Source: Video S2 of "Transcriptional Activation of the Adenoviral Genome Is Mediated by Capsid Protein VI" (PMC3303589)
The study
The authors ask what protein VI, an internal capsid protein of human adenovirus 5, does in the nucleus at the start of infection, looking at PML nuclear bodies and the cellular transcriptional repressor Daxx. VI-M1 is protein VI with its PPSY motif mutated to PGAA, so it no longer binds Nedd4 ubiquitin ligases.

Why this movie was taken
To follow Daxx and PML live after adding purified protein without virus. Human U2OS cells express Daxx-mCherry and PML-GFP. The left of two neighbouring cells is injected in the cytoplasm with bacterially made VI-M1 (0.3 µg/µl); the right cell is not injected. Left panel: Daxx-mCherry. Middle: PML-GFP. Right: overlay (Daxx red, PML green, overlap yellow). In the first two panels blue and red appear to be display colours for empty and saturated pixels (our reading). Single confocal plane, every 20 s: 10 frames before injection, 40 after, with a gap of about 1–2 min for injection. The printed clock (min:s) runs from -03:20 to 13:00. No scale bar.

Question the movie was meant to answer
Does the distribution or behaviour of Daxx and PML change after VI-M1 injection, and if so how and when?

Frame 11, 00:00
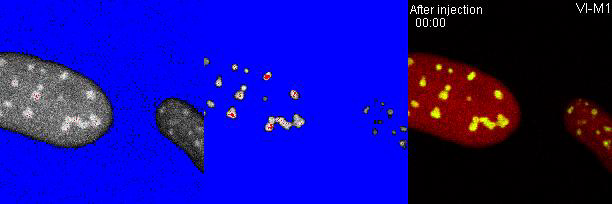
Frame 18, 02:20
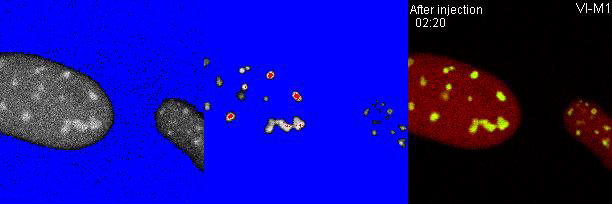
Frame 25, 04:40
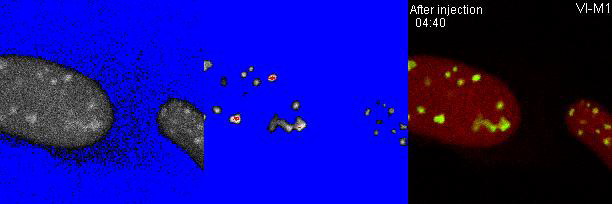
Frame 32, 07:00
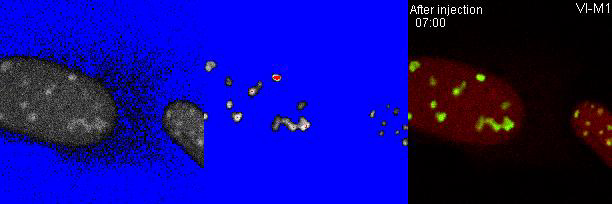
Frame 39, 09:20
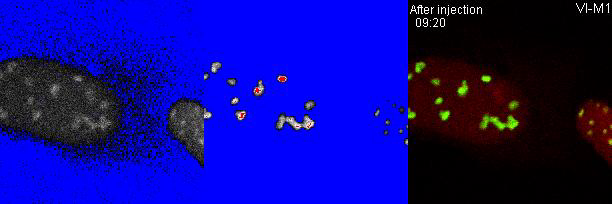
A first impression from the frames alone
The course resembles membrane permeabilisation with selective washout of soluble Daxx, rather than specific displacement from PML. Seen: the nucleoplasm drains over minutes, cytoplasmic Daxx appears and later weakens, while Daxx at PML bodies and in the PML-free patch is partly retained and PML stays in bodies. Known: protein VI can disrupt membranes through an N-terminal amphipathic region; the companion truncated VI (delta54) causes no comparable cytoplasmic Daxx according to the summary. Inference: injected VI-M1 could make the envelope, and perhaps the plasma membrane, leaky, giving a mild-extraction pattern in which soluble protein leaves and bound protein stays. Loss of Daxx from bodies would then follow partly from mass action. No unrelated soluble nuclear protein is imaged here, so Daxx specificity is not shown.

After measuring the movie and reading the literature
Injected viral protein may make nuclei leak Daxx
In two of two cells injected with helix-containing adenovirus protein VI, the repressor Daxx drains from the nucleus through the cytoplasm while some stays behind at nuclear bodies; a membrane leak could explain this as well as directed export, but leakage was never tested.

Nothing in these movies tests leakage directly: there is no inert nuclear protein, dye, envelope marker or export inhibitor, and only one injected cell per protein. What is seen is drainage. In the VI-M1 cell nucleoplasmic Daxx falls from 147 to 34 units while the neighbour stays at 74-80 and nuclear area is stable. VI-wt drains too, so 2 of 2 cells with helix-containing protein; the one delta54 cell does not.

Several features suggest more than directed export. In M1, cytoplasmic Daxx appears in one 20 s step on one side of the nucleus, and the other side fills over the next minute to at least the same level. Nuclear loss speeds up after a break in both draining cells, robustly to display offset, although the break time moves by several frames. In M1 the cytoplasmic signal then falls 31-37% in all three regions measured while the nucleus still empties, which needs a sink. Some Daxx remains at every late PML body measured, 10 in M1 and 9 in wt.

Several results go the other way. VI-wt fills the cytoplasm slowly and all round, and its later cytoplasmic fall is only 14-15% in two regions and absent in a third. The late rise in body-to-nucleoplasm ratio also occurs in delta54, without drainage to the cytoplasm, so it cannot prove washout. Compression smears green objects into overlay red, which inflates such ratios, although retained bodies are visible in the grey panel and in Fig 7A. Delta54 lacks both lysis and PML targeting, so it cannot separate leak from carrying.

The first reader set washout against specific displacement. Delta54 shows that Daxx can leave bodies with no drainage: excess Daxx per PML signal halves and recovers (1 of 1), as the authors report. In M1 the apparent early dip coincides with dimmer PML and vanishes when normalised to it; in wt it is almost absent. In draining cells, then, loss from bodies may partly follow drainage. The two readings are not exclusive, and the movies do not divide the loss between them.

The paper reports displacement, cytoplasmic arrival and exit time, and reads them as export. Helix-based lysis of endosomes by protein VI, intact in M1, is the nearest known result. A leak at the nuclear envelope would be a new site for a known activity. I put a material contribution at about 0.4. Inert nuclear reporter plus impermeant dye, with helix point mutants, would decide it.

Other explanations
1. Active export or carrying by VI (authors' view). For: helix needed for PML targeting; transfected VI places endogenous Daxx in cytoplasmic dots with VI (Figs 5, S6); wt and M1 differ in exit time (Fig 7C); wt cytoplasm fills all round. Against: diffuse haze instead of dots; cytoplasmic fall and one-sided onset in M1. About 0.35 as main cause.
2. Blocked re-import or stalled transport with passive efflux. For: smooth near-exponential loss in 2 of 2. Against: one-sided onset in M1. About 0.15.
3. Needle injury or cell death. For: one-sided onset in 1 of 2 could be injury. Against: 0 of 1 delta54 cell drains; the buffer still shows nuclear Daxx (Fig 7A; no movie); >15 cells per condition scored for exit. About 0.1.
4. Degradation: could be a sink but not the source of cytoplasmic Daxx; the paper says steady-state Daxx was unchanged, data not shown. Low.
5. Imaging. Neighbour and area controls exclude bleaching or gross focus loss as cause of M1 drainage. GFP bleed-through into the Daxx panel is unlikely: a GFP-bright speck outside the nuclei reads about 1 in the grey panel, but 10-32 in the overlay red, so compression colour smear inflates overlay ratios at PML bodies. Retained bodies are still visible in the grey panel and in Fig 7A.

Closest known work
Nearest opened: PMC2841620 (passages). Says most membrane-lytic activity maps to the N-terminal amphipathic helix of protein VI, and M1 virus breaches endosomes like wt. Differs: endosomes, no nucleus or Daxx. Left as new: a possible leak of the nuclear envelope behind the injection result, untested.
PMC3303589 (source; opened): same movies, read as export.
PMC5325606 (opened, passages): PPxY mutation does not reduce membrane rupture at entry.
PMC8657697 (opened, passages): adenovirus infection makes the nuclear envelope leaky to 70 kDa dextran, independent of ADP; infection, not injected VI.
Not opened, abstracts only: PMC8826800 (CRM1 and capsid disassembly), PMC3814971 (parvovirus nuclear envelope breakdown, including by microinjection), PMC9342788 (endosomal damage). Wiethoff 2005 could not be opened. Ten searches found no paper on protein VI permeabilising the nuclear envelope; the search covers titles and abstracts of open papers only.

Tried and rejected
- Displacement before leak within M1: withdrawn. PML-GFP dims 35% at the same frames and Daxx excess per GFP has no dip; wt has almost none.
- Rising body/nucleoplasm ratio as proof of washout: withdrawn, because delta54 also rises without drainage to the cytoplasm.
- One-sided onset as a rule: 1 of 2 only.
- Later cytoplasmic fall as general: strong in M1, weak in wt.
- Bleaching and gross drift in M1: rejected by neighbour and area.
- GFP bleed-through into the Daxx panel: unlikely (dark at a GFP-bright speck); overlay colour smear is real.
- Nucleolar gain: rejected; absolute signal falls, identity untested. Pre/late maps outside PML correlate -0.12 (M1), -0.42 (wt), 0.69 (delta54), but a focus change at injection affects wt.
- Thickness or clipping as cause of the one-sided onset: unlikely, as the later side ends as bright or brighter; not excluded.
- Left panel for intensity: replaced by overlay red because display colours overwrite values.

